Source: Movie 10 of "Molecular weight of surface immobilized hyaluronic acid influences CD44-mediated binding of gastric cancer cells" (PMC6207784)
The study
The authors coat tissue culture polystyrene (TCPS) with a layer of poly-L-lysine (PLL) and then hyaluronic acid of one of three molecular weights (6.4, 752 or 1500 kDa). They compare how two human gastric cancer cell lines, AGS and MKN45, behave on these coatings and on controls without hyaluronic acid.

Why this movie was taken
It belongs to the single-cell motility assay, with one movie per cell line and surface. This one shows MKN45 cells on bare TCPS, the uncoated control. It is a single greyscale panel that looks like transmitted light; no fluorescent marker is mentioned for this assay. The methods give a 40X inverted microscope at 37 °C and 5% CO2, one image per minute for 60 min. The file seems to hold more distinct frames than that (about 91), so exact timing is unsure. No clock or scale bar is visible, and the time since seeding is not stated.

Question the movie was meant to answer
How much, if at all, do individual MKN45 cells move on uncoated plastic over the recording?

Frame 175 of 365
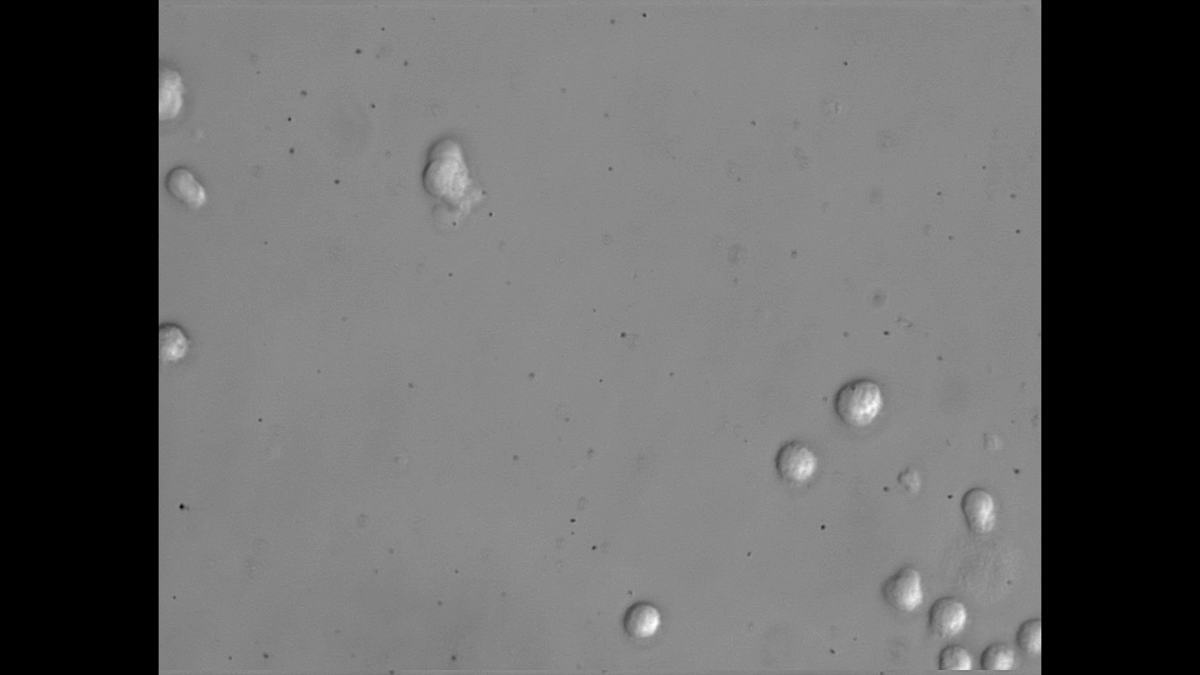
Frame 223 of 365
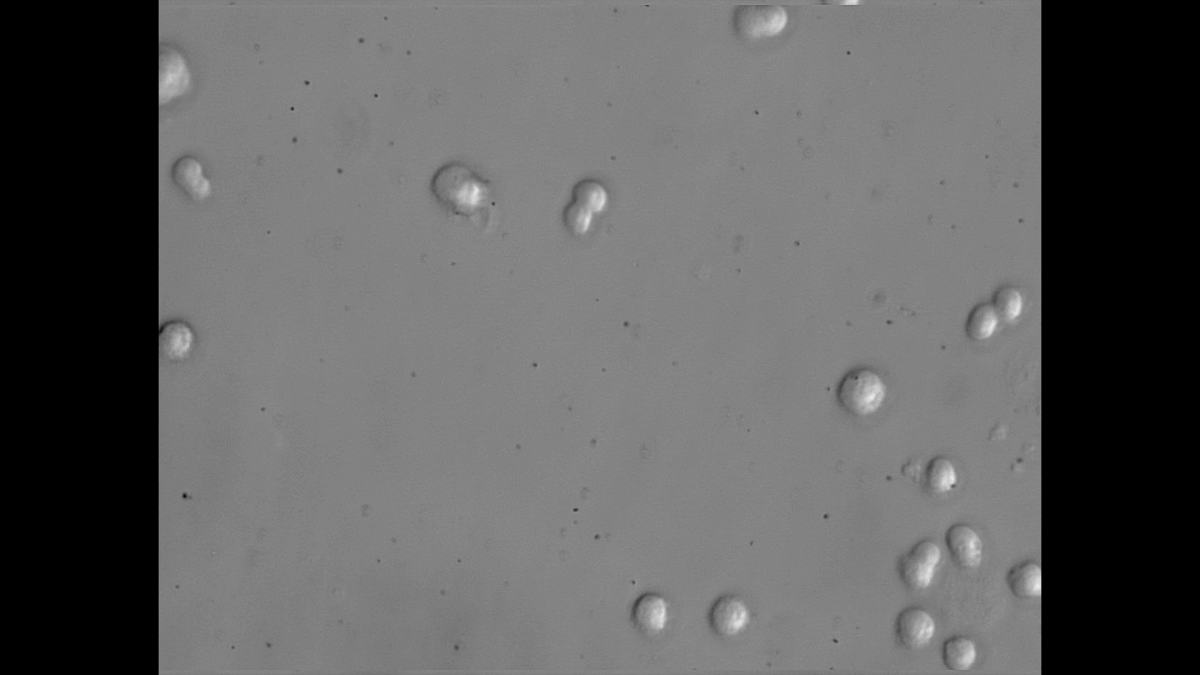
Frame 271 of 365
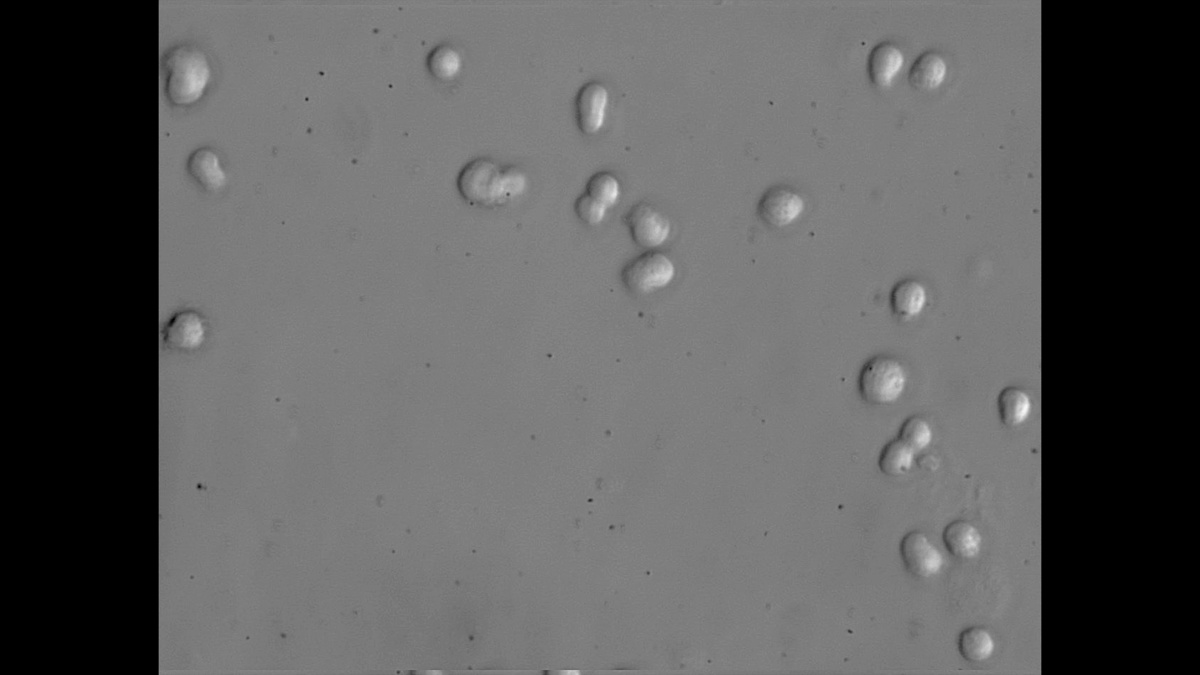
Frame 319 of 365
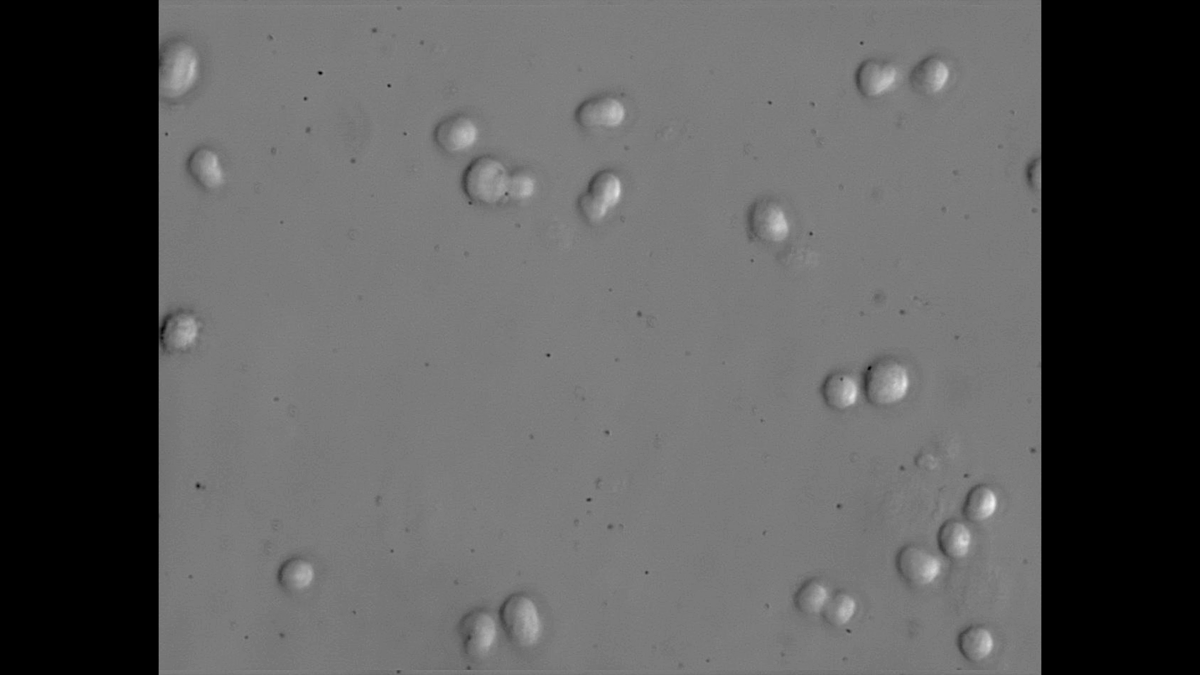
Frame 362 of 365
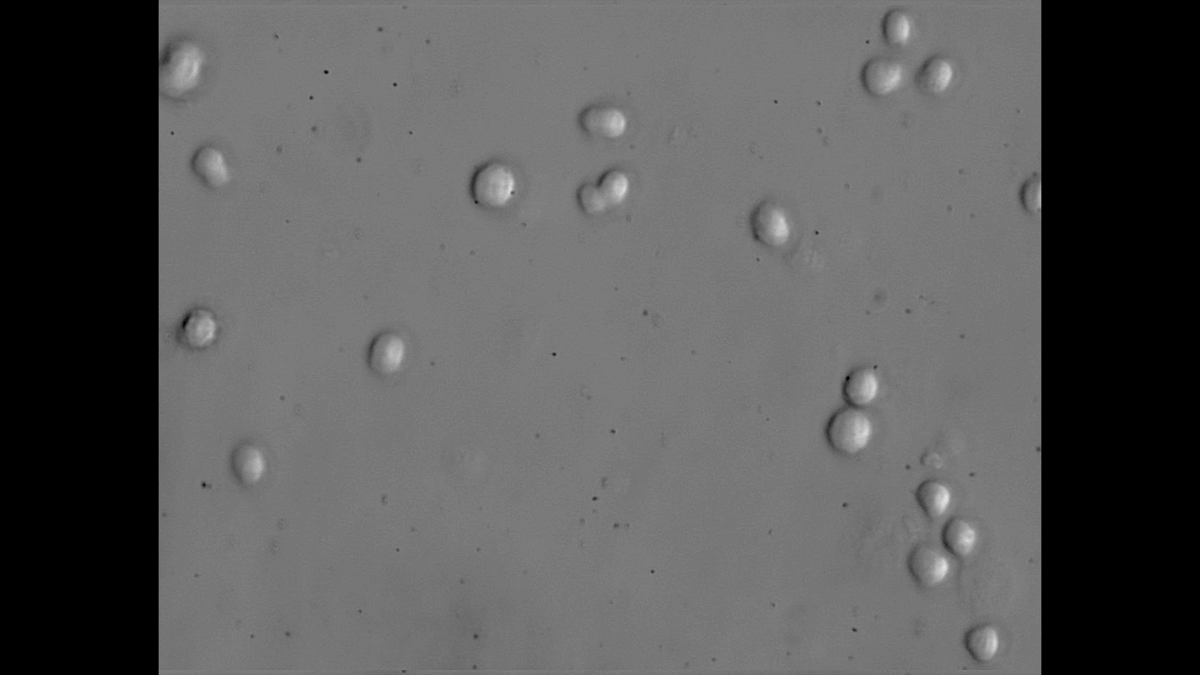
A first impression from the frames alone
Several long-held contacts fail in the same short window. Seen: between the sampled frames 331 and 341 the held cells hardly move. Between 341 and 351 (about 2 min) the large right-hand cell, held for about 55 min, swings around its neighbour. In the same window the central pair loses its smaller cell, the round cell beside that pair starts to travel, and a loose newcomer moves several diameters. Settled debris hardly shifts. Inference: separate weak bonds are unlikely to fail together by chance, so a shared trigger such as a flow pulse, vibration or temperature step is plausible. Each cell may simply be read out at its own bond strength. This would weaken the reading that each cell attaches and releases on its own schedule. The earlier window 155-166 looks similar: a cell leaves the large cell, several newcomers appear, and the central pair changes shape.

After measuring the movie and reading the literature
Late 'joint release' is drift plus one detachment
Several loosely attached cancer cells seem to break free together near the end of one movie, but image-by-image tracking shows one clear detachment of a long-held cell (1 of the 4 events named) within a shared sideways drift, and no visible pulse of drift or stage jolt.

What could not be tested comes first. There are no tracer beads, no logs and no images faster than about one per minute, so the cause of the motion is open. The strict release test is weak: about five joint releases would be needed to stand out.

These MKN45 cells are round and barely attached to bare plastic. Loose ones cross the field, stop and travel on. The first reader saw four things happen between frames 341 and 351 and suggested a shared trigger. Part of that is sampling: the file has 61 distinct images, so the 'quiet' sample spans one interval and the 'busy' one two.

Image by image, one of the four is a clear release of a long-held cell. The large right-hand cell, still for images 50-56, shifts 9 px, then about 33 px. It swings round its neighbour at constant spacing and rests 15 degrees left of straight down, inside the newcomer's range of 11 to 23 degrees, like a weathervane. The newcomer was already moving and keeps 91-104 px per interval. The round cell had rolled in only about six minutes before, kept creeping, then gained speed gradually. The small cell of the central pair fades where it sits while debris stays sharp; dying or rising out of focus, I cannot tell.

Of 17 cells followed, 11 stay within about 4 px in both intervals. Debris moves about half a pixel or less. The release test counts 14 events in 302 held-cell intervals, two in the window, both from one doublet.

Evidence against my reading: four cells have their sharpest change at or near 56>57, including a left-edge cell that shifts across the drift. A looser test at 8 px gave P = 0.014; its events include outline jitter and linked cells, and at 10 px P is 0.99. The steady speed rests on one free cell. Movers' agreement falls to 0.62 in images 55-60. A brief disturbance is unlikely, not excluded.

The firmer result is a shared direction in this movie, resultant 0.89-0.97 over images 36-54, clear in one of four other movies, AGS on plastic. This fits passive transport; liquid flow is inferred. Fig. 6 has its largest bars on bare plastic and Fig. S5 shows near-parallel MKN45 tracks. The proposed shared trigger is not supported.

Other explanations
1. Flow pulse: about 0.07. For: 4 cells change near 56>57. Against: 1 tracked free cell keeps a flat speed, the round cell accelerates over 4 intervals, 11 of 17 cells stay put. A pulse well under one interval cannot be excluded; one free cell is a thin flow gauge.
2. Vibration or stage jolt: about 0.05. Against: debris steps of about 0.5 px or less in the window; a 9 px stage step at 41>42 brings no release burst. A jolt that returns to place between images would be missed.
3. Temperature or focus step: about 0.03. Against: debris sharpness flat, background falls smoothly. Temperature itself untested.
4. Active crawling or pulling by the large cell: about 0.07. Against: it ends on the drift axis.
Separate sub-question, small cell of the central pair: lysis in place or lifting out of focus. Lysis slightly favoured because the ghost stays put where a free cell moves about 90 px per interval. Undecided.

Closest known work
Nearest opened: PMC6207784 (source): same cells and surface, plots tracks and displacement; differs in not reporting releases or common drift direction. 
PMC7644619 (opened, passages): thermal convection carries beads and Jurkat cells over a substrate; same idea of passive transport, but laser-driven by design. 
PMC5349612 and PMC7013535 (not opened, openings only): rolling or detachment of weakly bound cells in shear; controlled flow, other systems. 
PMC11355451 (not opened, opening only): stage-drift correction. 
Five searches showed no paper on joint release in a still dish, which is not proof that none exists. 
Left as new: nothing established; only the untested brief-disturbance case.

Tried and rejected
Duplicate frames (61 distinct images; unequal sampling found). Stage shift. Focus or light change. First blob trackers dropped or doubled cells and were replaced by segmentation. Track-based onset test: P = 0.014 at 8 px, 0.99 at 10 px; the 8 px result is contaminated by outline jitter and one coupled doublet but is reported as counter-evidence. Template test: no excess; spike-in check shows limited power. One combined control run returned nothing and was split. Drift at images 7-8 locked to zero and was set by hand, outside the window. The earlier window 155-166 (images 26-28): 0 releases in 12 held-cell intervals; the cell that leaves the large cell was already rolling (steps 7-36 px over 21>26).

